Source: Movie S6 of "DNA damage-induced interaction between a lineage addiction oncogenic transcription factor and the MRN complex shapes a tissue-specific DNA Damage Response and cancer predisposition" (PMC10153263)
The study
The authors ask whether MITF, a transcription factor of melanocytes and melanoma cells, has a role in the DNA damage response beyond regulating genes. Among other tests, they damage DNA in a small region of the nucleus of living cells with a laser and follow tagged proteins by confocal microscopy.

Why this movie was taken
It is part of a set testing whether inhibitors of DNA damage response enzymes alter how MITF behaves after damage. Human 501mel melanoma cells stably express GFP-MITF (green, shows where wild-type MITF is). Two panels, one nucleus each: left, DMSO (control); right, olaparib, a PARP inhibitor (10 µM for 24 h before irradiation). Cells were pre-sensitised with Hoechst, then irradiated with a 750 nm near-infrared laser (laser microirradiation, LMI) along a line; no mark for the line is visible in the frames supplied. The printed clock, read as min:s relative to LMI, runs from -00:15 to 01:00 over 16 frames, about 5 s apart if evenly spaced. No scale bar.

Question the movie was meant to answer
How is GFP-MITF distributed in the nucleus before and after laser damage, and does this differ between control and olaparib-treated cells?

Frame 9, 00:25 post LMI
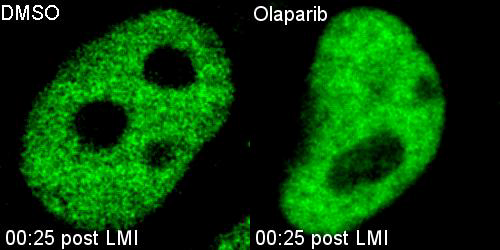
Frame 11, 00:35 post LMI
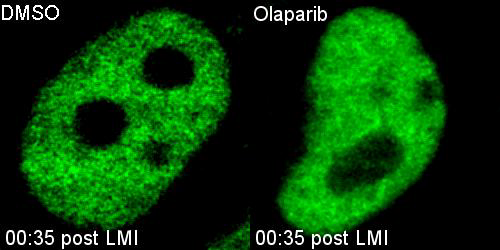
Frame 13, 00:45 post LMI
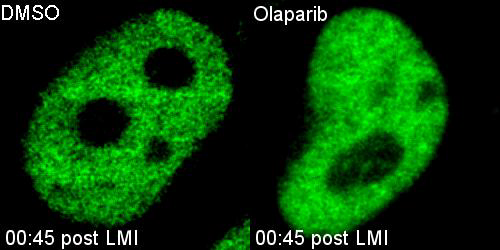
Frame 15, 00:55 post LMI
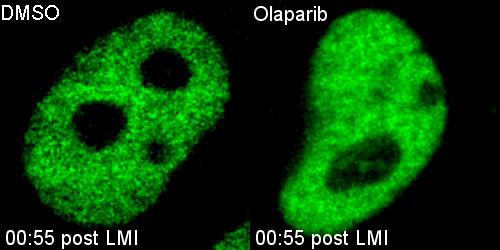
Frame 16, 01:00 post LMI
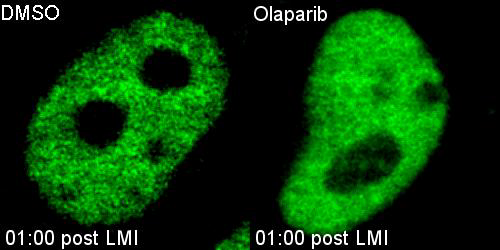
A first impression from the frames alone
With PARP inhibited, MITF accumulation is delayed but reaches a control-like relative level. Seen: no convincing nucleoplasmic line until about 00:25-00:35, then a steady rise to about 17% at 00:45 and 21% at 01:00 (earlier notes), still rising when the movie ends, whereas the control rises early and levels off. Known: PARP1 makes poly(ADP-ribose) at breaks within seconds, and olaparib blocks this. Inference: there may be two capture steps, a fast PARP-dependent one and a slower PARP-independent one. Alternatives are fewer breaks, a different focal depth, a larger slowly exchanging MITF pool, or incomplete inhibition; there is one cell per condition.

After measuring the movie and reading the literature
Blocking PARP slows and weakens MITF's arrival
In the one wild-type cell shown with the damage-sensing enzyme PARP inhibited, the melanoma protein MITF still collects at a laser-damaged line but late; the paper's own graph over several cells shows a late rise that is much weaker than in untreated cells, although its text says recruitment was prevented.

MITF gathers along laser-damaged lines in melanoma nuclei. The first reader proposed that, with PARP inhibited, this is late but finally reaches the control level. The delay holds in the one wild-type cell available; the control-like level does not.

The tests that would settle the cause, a PAR or PARP1 signal, PARP1 knockout and more dose-matched cells, cannot be run on these movies.

In the olaparib nucleus a horizontal line is only about 5% above its flanks for the first 20 printed seconds, becomes clearer from 00:25, and averages 19% in the last four frames. Late, horizontal is the strongest of twelve orientations. The line survives leaving out the growing dark spot and using either flank alone, and the raw stripe signal itself rises about 10%. So this is not only the surroundings dimming, though flanks do fall.

Half of the final level comes at about 30 s, against 10-15 s for all eight lines in four recruiting cells (control, ATM and ATR inhibitors). Early share of the final signal is lower than in six of eight lines with separate intervals; two overlap, and one weak VE822 line can look nearly as slow under some settings.

The final level matches one of two control lines. Averaging both stripes gives 1.13 against 1.24. The published multi-cell curve decides: olaparib is flat to about 50 s and then rises to about 1.07, control 1.23-1.35. The measured line is stronger than the average treated cell.

Was the laser simply late? A nucleolar band on the second line changes in the first post-laser frame, near the authors' lower arrowhead. This is weak evidence, because the first change is mostly falling flanks. In the nucleoplasm beside it, the second line rises late too.

The late rise is therefore already plotted, though the text says olaparib 'prevented' recruitment. What is added is small: for wild-type MITF, 'reduced and delayed' fits better. The movie clock is probably two-fold short, since sixteen frames fit a plot of about -30 to 120 s; relative delay is unaffected.

Why some MITF still arrives is open: residual PAR, binding to PARP1 that persists under inhibitor, or a slower separate step. Against a robust second route, the S325E curve under olaparib stays at baseline; my one S325E cell is ambiguous. Display offsets differ between panels, so amplitudes compare only roughly. Incomplete PARP dependence is known for BRN2 after UV.

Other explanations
1. Incomplete PARP inhibition or residual PAR (about 30% as cause of the residual). For: a slow weak version of the normal process needs no second step. Against: 10 uM for 24 h is a high dose (established knowledge). Untested.

2. Affinity for PARP1 protein persisting on breaks under inhibitor (about 20%). For: PARP inhibitors leave initial PARP1 recruitment intact and prolong its foci; the source cites Izhar et al. for affinity to PARP1. Against: no PARP1 channel. Untested.

3. Fewer breaks or changed focal plane at this line (about 15%). For: one cell, a dark spot grows nearby, and the dose is unknown; one line in a VE822 cell is also weak and slowish. Against: the line survives removal of the spot's columns and the population curve is delayed too.

4. Noise or drift (about 5%). Against: orientation test and bootstrap; shifts at most 0.4 px.

5. Retention while the rest of the nucleus dims. For: the paper's Fig. S3F shows this for untreated cells; flanks here fall about 7-10%. Against as the whole story: the raw stripe rises about 10%. Likely contributes about half of this cell's ratio.

6. Unequal display offset: DMSO nucleoli near 0, olaparib nucleolus about 30-40, and the DMSO nucleus area above threshold shrinks 18% versus 6%. Cross-panel amplitudes are not strictly comparable.

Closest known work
Nearest: PMC10153263 (source, opened), whose Fig. 4C plots the delayed weak rise in the same cells and treatment. Left as new: only the single-cell, line-resolved measurement and the remark that 'prevented' is too strong; no new biology.

PMC6411009 (opened): BRN2; no GFP-BRN2 detectable at laser damage with olaparib, but after UV micro-irradiation 'diminished, though not prevented'. Same: incomplete PARP dependence of a transcription factor. Differs: protein, UV, no delay in passages read.

PMC4756852 (opened): femtosecond NIR; rapid TRF2 recruitment is PARP-dependent, and PARP activation depends on laser dose. Differs: protein.

PMC7515702 (opened): PARP inhibitors delay XRCC1-LIG3 and prolong PARP1 foci. Differs: proteins, mainly niraparib and talazoparib.

PMC9023293 (abstract only): PARP2 switches from rapid PAR-dependent to residual DNA-dependent recruitment. Differs: protein.

PMC5358341 (opened): NIPBL has independent recruitment routes; PARP inhibition has no effect.

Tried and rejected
Olaparib nucleoplasmic peaks at y=128 and y=165 were not counted: y=128 does not stand out from other orientations, and y=165 is the row of the second laser line but lies beside the nucleolus (1.11 late, rising only after frame 11). S325E plus olaparib: horizontal late ratios 1.23 and 1.18, apparently against the paper's 'abolished', but a 135-degree line scores 1.34, so no claim. The S4 DNA-PK inhibitor cell gave 1.05 horizontally, below oblique scores of up to 1.09, so the method does not find a horizontal line everywhere. A nucleolar mask in a check included background; a check replaces it. My earlier weight on the dark spot and on pure retention was lowered after a check.

